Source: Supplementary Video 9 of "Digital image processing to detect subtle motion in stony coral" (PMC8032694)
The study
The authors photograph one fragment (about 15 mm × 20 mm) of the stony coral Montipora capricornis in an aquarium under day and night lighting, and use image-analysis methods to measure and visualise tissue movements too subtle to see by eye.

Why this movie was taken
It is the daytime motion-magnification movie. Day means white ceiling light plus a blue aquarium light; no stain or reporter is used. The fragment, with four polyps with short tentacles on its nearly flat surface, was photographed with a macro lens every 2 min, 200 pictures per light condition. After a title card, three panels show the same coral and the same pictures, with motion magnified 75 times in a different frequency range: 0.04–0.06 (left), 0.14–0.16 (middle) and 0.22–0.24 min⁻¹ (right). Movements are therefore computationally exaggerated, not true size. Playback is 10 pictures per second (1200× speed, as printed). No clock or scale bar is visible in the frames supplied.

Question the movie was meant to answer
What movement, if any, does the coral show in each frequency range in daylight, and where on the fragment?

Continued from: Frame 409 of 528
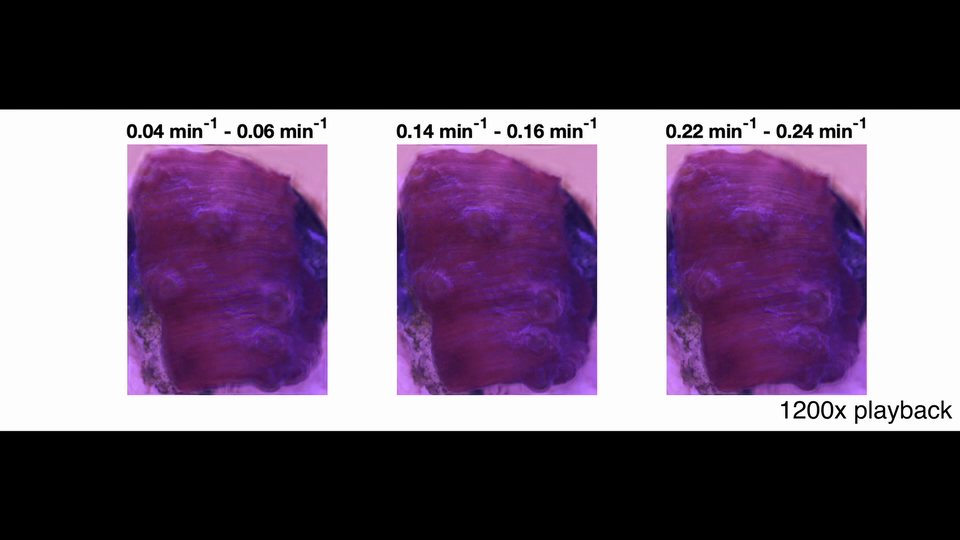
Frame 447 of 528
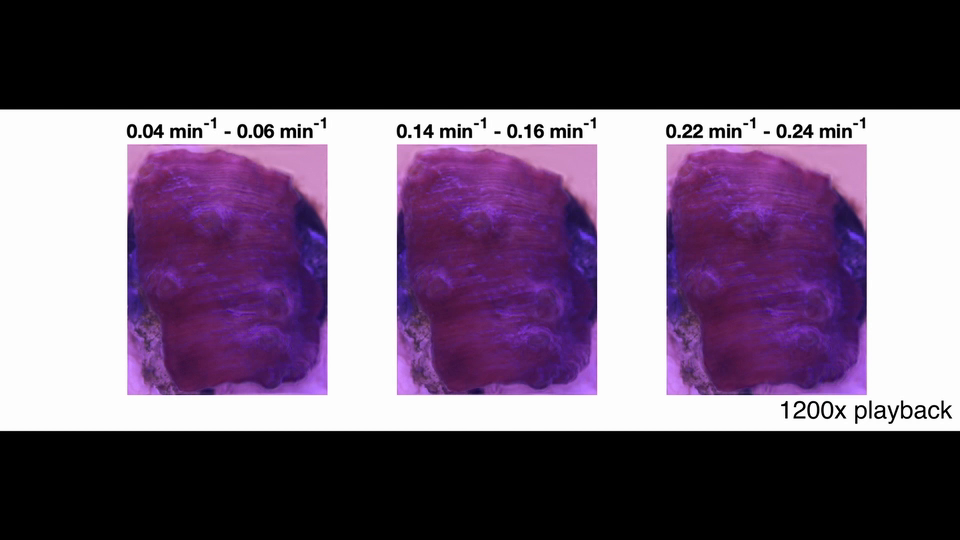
The upper-middle polyp partly refills or lifts its oral disc, reversing some of the flattening seen earlier. Over roughly 30 minutes its dark patch becomes a paler, rounder mound beneath the bright upper rim; this emerges around halfway and remains at the end in all three bands. Relaxing polyp-wall muscle while gastrovascular fluid slowly re-enters the cavity could do this, although altered highlights on the wet surface remain possible. Its loss and partial recovery of form take about an hour or more, slower than any magnified band, so this looks like slow drift in posture and not a band-specific oscillation.

The other polyps are less consistent. The one at the opposite margin from the ringed polyp rounds into a dome for part of the interval, then looks flatter again in the fastest band. The ringed polyp is clear for much of the time but ends softer, while the lowest polyp's ring fades and returns. They do not follow the upper polyp's course, which favours local adjustment over colony-wide coordination. The coenosarc ridges hold and no tentacles emerge.

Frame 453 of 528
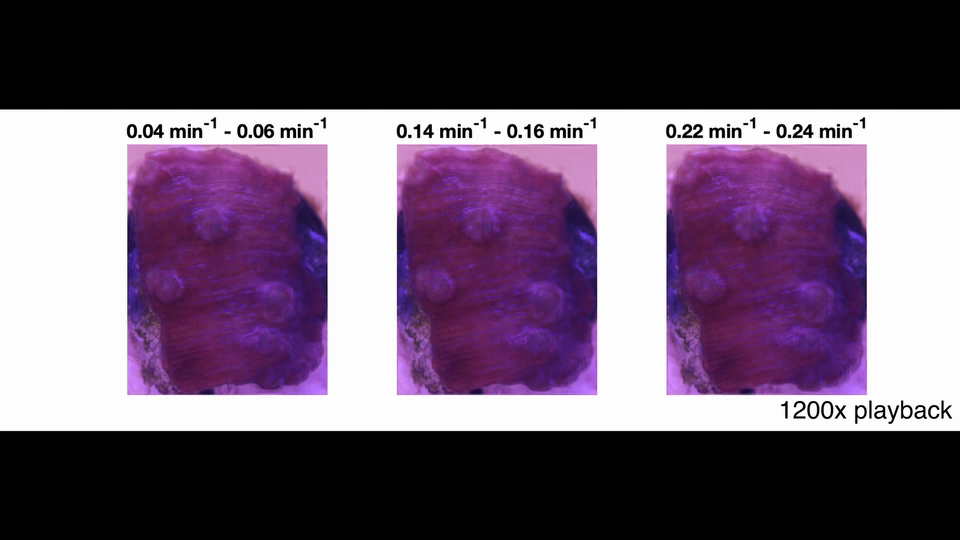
All four polyps pulse together again after a long pause. Over about 6 minutes the colony first stays nearly still; then, within one picture step (about 2 minutes), the upper-middle polyp and the one opposite the ringed polyp become full, paler domes, and the ringed polyp's dark disc fills in. The lowest polyp joins more weakly, and the small site at the colony corner pales too. No long tentacles emerge. This comes about 98 minutes after the previous pulse, so the spacing is irregular.

A pale dome in place of a dark disc could mean that muscles pulled the oral disc in and tissue closed over it, or that relaxed polyps filled with fluid. I lean toward contraction, because a nerve-net signal can reach every polyp quickly, though pictures 2 minutes apart cannot show which polyp led. The bright coenosarc streaks fade while fine ridges in the lower coenosarc become crisper, which would suit tissue tightening over the skeleton. The water and overall sharpness are unchanged, which argues against lamps or defocus.

The match across all three bands points to the original pictures, not a band-specific rhythm.

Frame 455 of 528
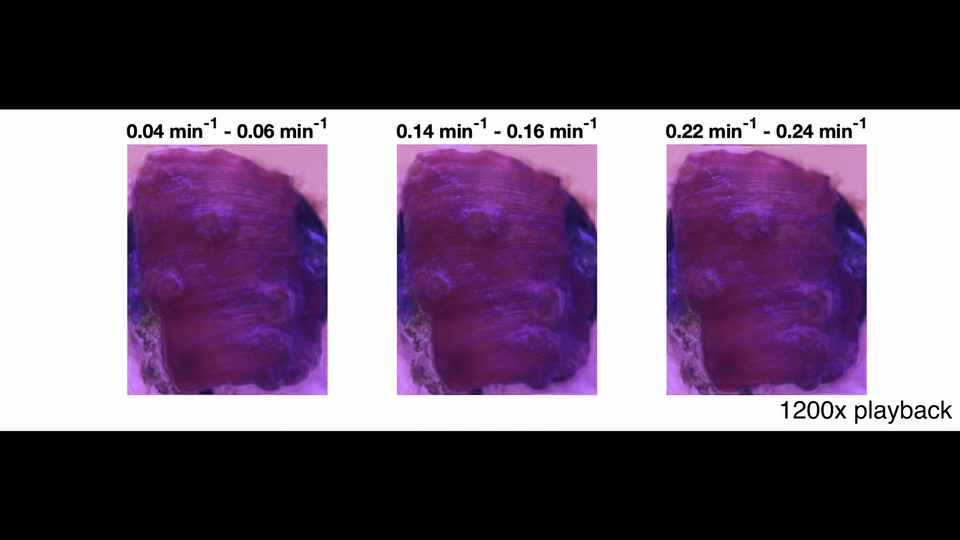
The polyps that had just become pale domes return together, so the event was a brief pulse and not the start of full extension. In under 2 minutes, about one picture step, the upper-middle polyp and the one opposite the ringed polyp go back to smaller, darker discs with ragged rims. The ringed polyp's centre darkens again inside a streakier rim, and the lowest polyp's small ring becomes clearer. If the pulse was a contraction, the polyp muscles have now relaxed and the oral discs reappeared; if it was inflation, tone returned and pushed fluid back. Either way, the joint reversal fits a nerve-net signal or common pressure change, though neither is visible. In M. capricornis, canals connect all the calices (PMC12765592), so a pressure route exists.

The coenosarc changes too: its bright streaks return around the polyps while the fine lower ridges fade, as if the sheet loosened again over the skeleton. The rubble beside the colony stays fixed and the water keeps its brightness, so a focal, camera or lighting shift is unlikely. All three bands show the reversal, and no tentacles emerge, so it is still not a band-specific rhythm.

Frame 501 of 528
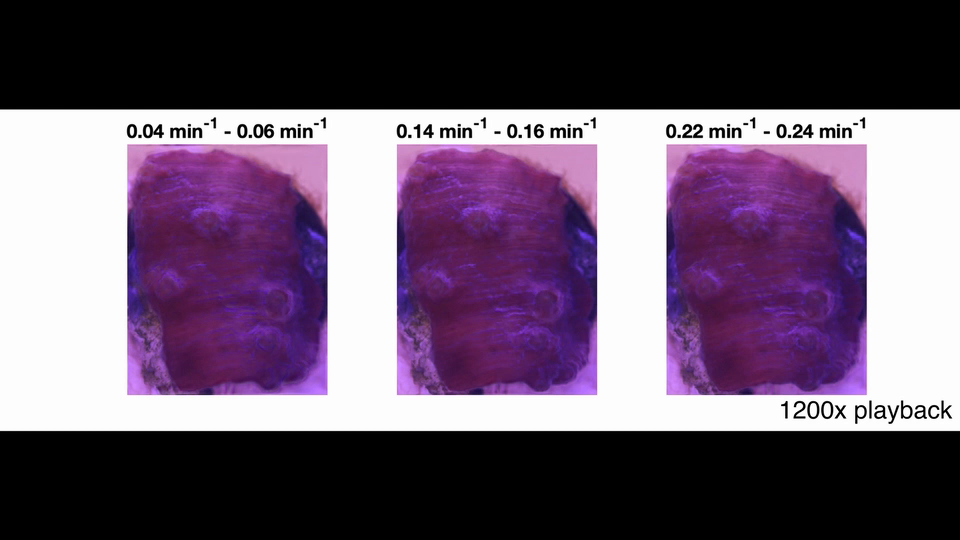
The four polyps pulse together about 28 minutes into this 40-minute interval, roughly half an hour after the previous pulse. For one picture the upper-middle and ringed polyps lose their dark discs and become pale, about 14% brighter; the lowest polyp brightens by about 8% and the opposite-side polyp by about 5%. The small site at the colony corner pales strongly as well. All are back near their earlier form in the next picture. The water and rubble hold steady, so a shared contraction, or a brief filling, is more likely than a change in light or focus.

Outside this event the polyps change little. The upper-middle polyp keeps a dark disc under a bright rim, and the ringed polyp stays a dark-centred ring with small changes in rim clarity. The opposite-side polyp alternates between a small ring and a streaky patch and ends flatter in the slowest band, while the lowest polyp's ring ends a little clearer, as local muscle tone or highlights on wet tissue could produce. About two slow cycles have passed without a regular swell and return, and no tentacles emerge.

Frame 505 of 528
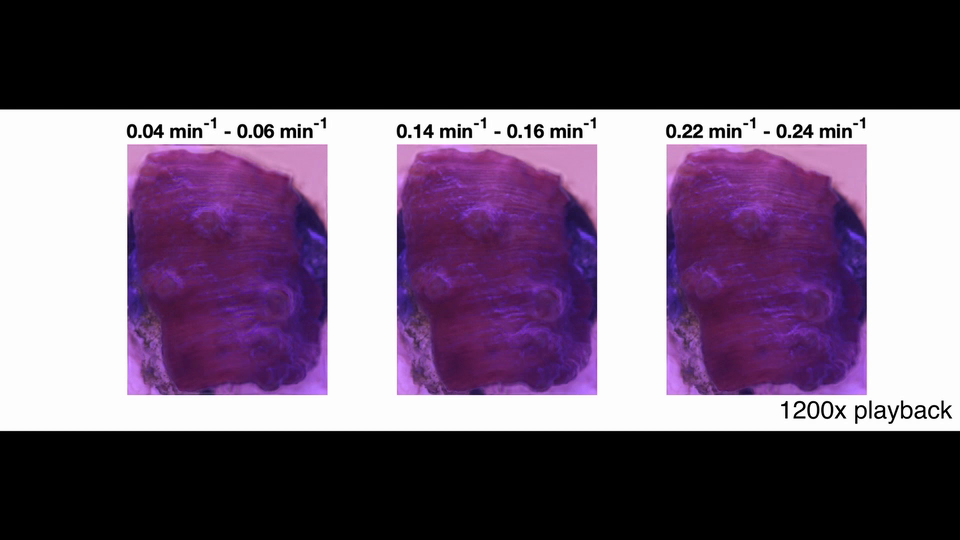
The lowest polyp changes posture abruptly while most of the colony holds still. Over about 3 minutes its small ring disappears in what looks like one picture step, leaving a darker, broader patch beneath a curved bright edge, and it has not returned by the end. The clearer ring in my last note was therefore short-lived. Either the polyp's muscles closed and drew in its oral disc, or the tissue around it swelled and hid the ring; these views cannot separate the two. The neighbouring ringed polyp ends with a slightly broader, softer rim, and folds along the nearby colony margin become more distinct, so a little fluid may have shifted locally through the shared cavity, though this is a guess.

The upper-middle polyp, the opposite-side polyp and most coenosarc ridges barely change, which makes a colony-wide lighting or focus shift a weaker explanation. The step appears in all three bands, so it was probably in the original pictures, and it is too brief to show rhythm.

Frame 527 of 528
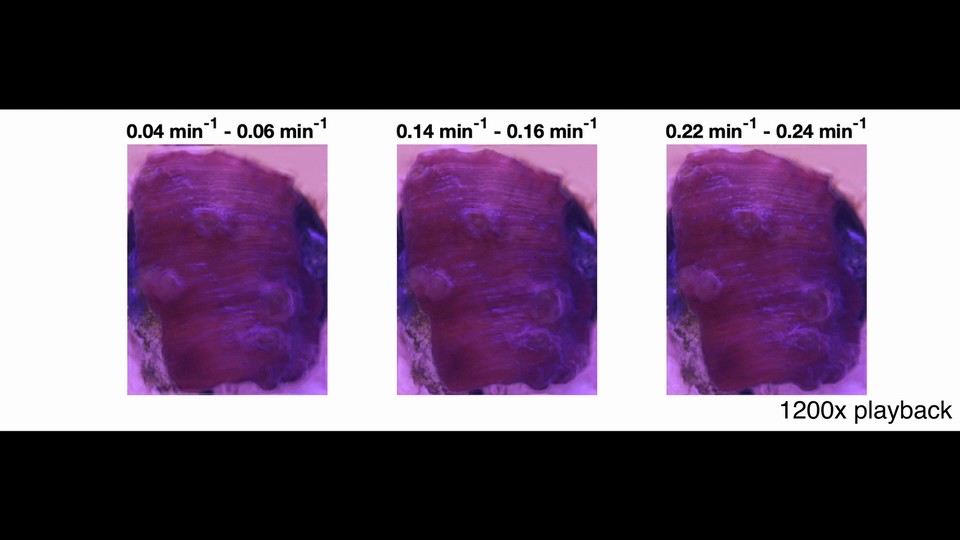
The polyps make one more joint pulse within the first 2 minutes or so, then adjust one by one to the end of the day sequence. In the pulse the upper-middle polyp becomes a full, pale dome, the ringed polyp's disc fills in, and the opposite-side and lowest polyps join only weakly; all return by the next picture. It comes about 16 minutes after the previous pulse. The coenosarc streaks fade as before, but the water beyond the colony barely changes, so a repeated colony-wide contraction, or brief inflation, is likelier than a light or focus shift.

Over the remaining quarter of an hour, the lowest polyp's dark patch gives way again to a rimmed disc, so its withdrawal or covering was temporary. The opposite-side polyp goes from a small ring to a paler, fuller dome in the last picture, as if fluid filled it, and the mound beside it pales too. The upper-middle polyp's disc shrinks late to a small ring under a bright rim, probably from rising muscle tone.

By eye, daytime change concentrates at the polyps, without tentacle extension, and the large changes look alike in all three bands. The joint pulses come 16 to 98 minutes apart, too irregularly to be a rhythm of any magnified band.

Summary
*Montipora capricornis* is a colony of polyps joined by thin coenosarc over a rigid skeleton; canals connect all its calices (PMC12765592). In corals generally, epitheliomuscular cells, coordinated by a nerve net, act against fluid in these cavities. Here the polyps changed form over about 6.6 hours of daylight, without visible tentacle extension, while the ridged coenosarc largely kept its pattern.

The main event is a brief joint pulse. Counting from the coral's first appearance, at about 1.1, 2.3, 3.1, 3.3, 4.0, 5.6, 6.1 and 6.4 h, all four polyps lost their dark discs and became paler together, to differing degrees, for a single picture, then returned within about 2 minutes. Each pulse therefore lasted under about 4 minutes. The gaps ran from 16 to 98 minutes.

More slowly, the upper-middle polyp became a mound by about 0.6 h, was vague at about 1.1 h, and formed a compact disc from about 2.5 h. It lost that disc by 4.7 h and partly recovered by 5.5 h. The lowest polyp lost its ring at about 6.3 h and regained a rimmed disc before the end. Muscle tone and fluid volume probably shifted, but neither was measured.

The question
This movie answers partly. Large daytime changes concentrate at the polyps and look alike in all three bands, including every joint pulse, so they were in the original pictures; the pulses also appear at the same times in the study's unmagnified daytime movie. Each band does carry extra motion at its own frequency, but it appears over polyps, ridged coenosarc, colony margin and bare rubble alike, so it cannot be assigned to living tissue from these panels. The study's mode maps of the same coral, without this magnification, show stronger daytime motion at the polyps than in the coenosarc, by roughly two to four times, in all three ranges, weakening from the slowest band to the faster ones. The same places therefore move in each range, most at low frequency. I found no regular rhythm: abrupt pulses spread over many frequencies, slow drift lies below the bands, and the fastest band is sampled barely twice per cycle.

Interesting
First, the polyps pulse together, eight times, while rubble and water hold steady (for example frames 270, 289, 335, 453, 489 and 508). My confidence is high that the polyps change jointly, low about the mechanism. I lean toward a nerve-net contraction that closes tissue over the oral discs; the adult coral *Euphyllia ancora* contracts within 30 seconds of exposure to a neuropeptide found in its own neurons (PMC7287070). Joint inflation is the alternative. Imaging every few seconds, from the side, before and after cutting the tissue between polyps, would separate them.

Second, the lowest polyp lost its ring abruptly while two other polyps barely changed (frames 501–505), suggesting local control alongside the joint pulses. My confidence is moderate that the change was local, low about its mechanism. Depth-resolved imaging, such as optical coherence tomography, could separate disc withdrawal from swelling of surrounding tissue.

Third, the upper-middle polyp changed posture over an hour or more (frames 227–447), slower than any magnified band. It might be adjusting exposure of tissue to light or exchange with seawater. I am moderately sure of the slow change, but its function is speculation. Longer unmagnified recordings under steady and stepped light, with local oxygen measurements, could test it.

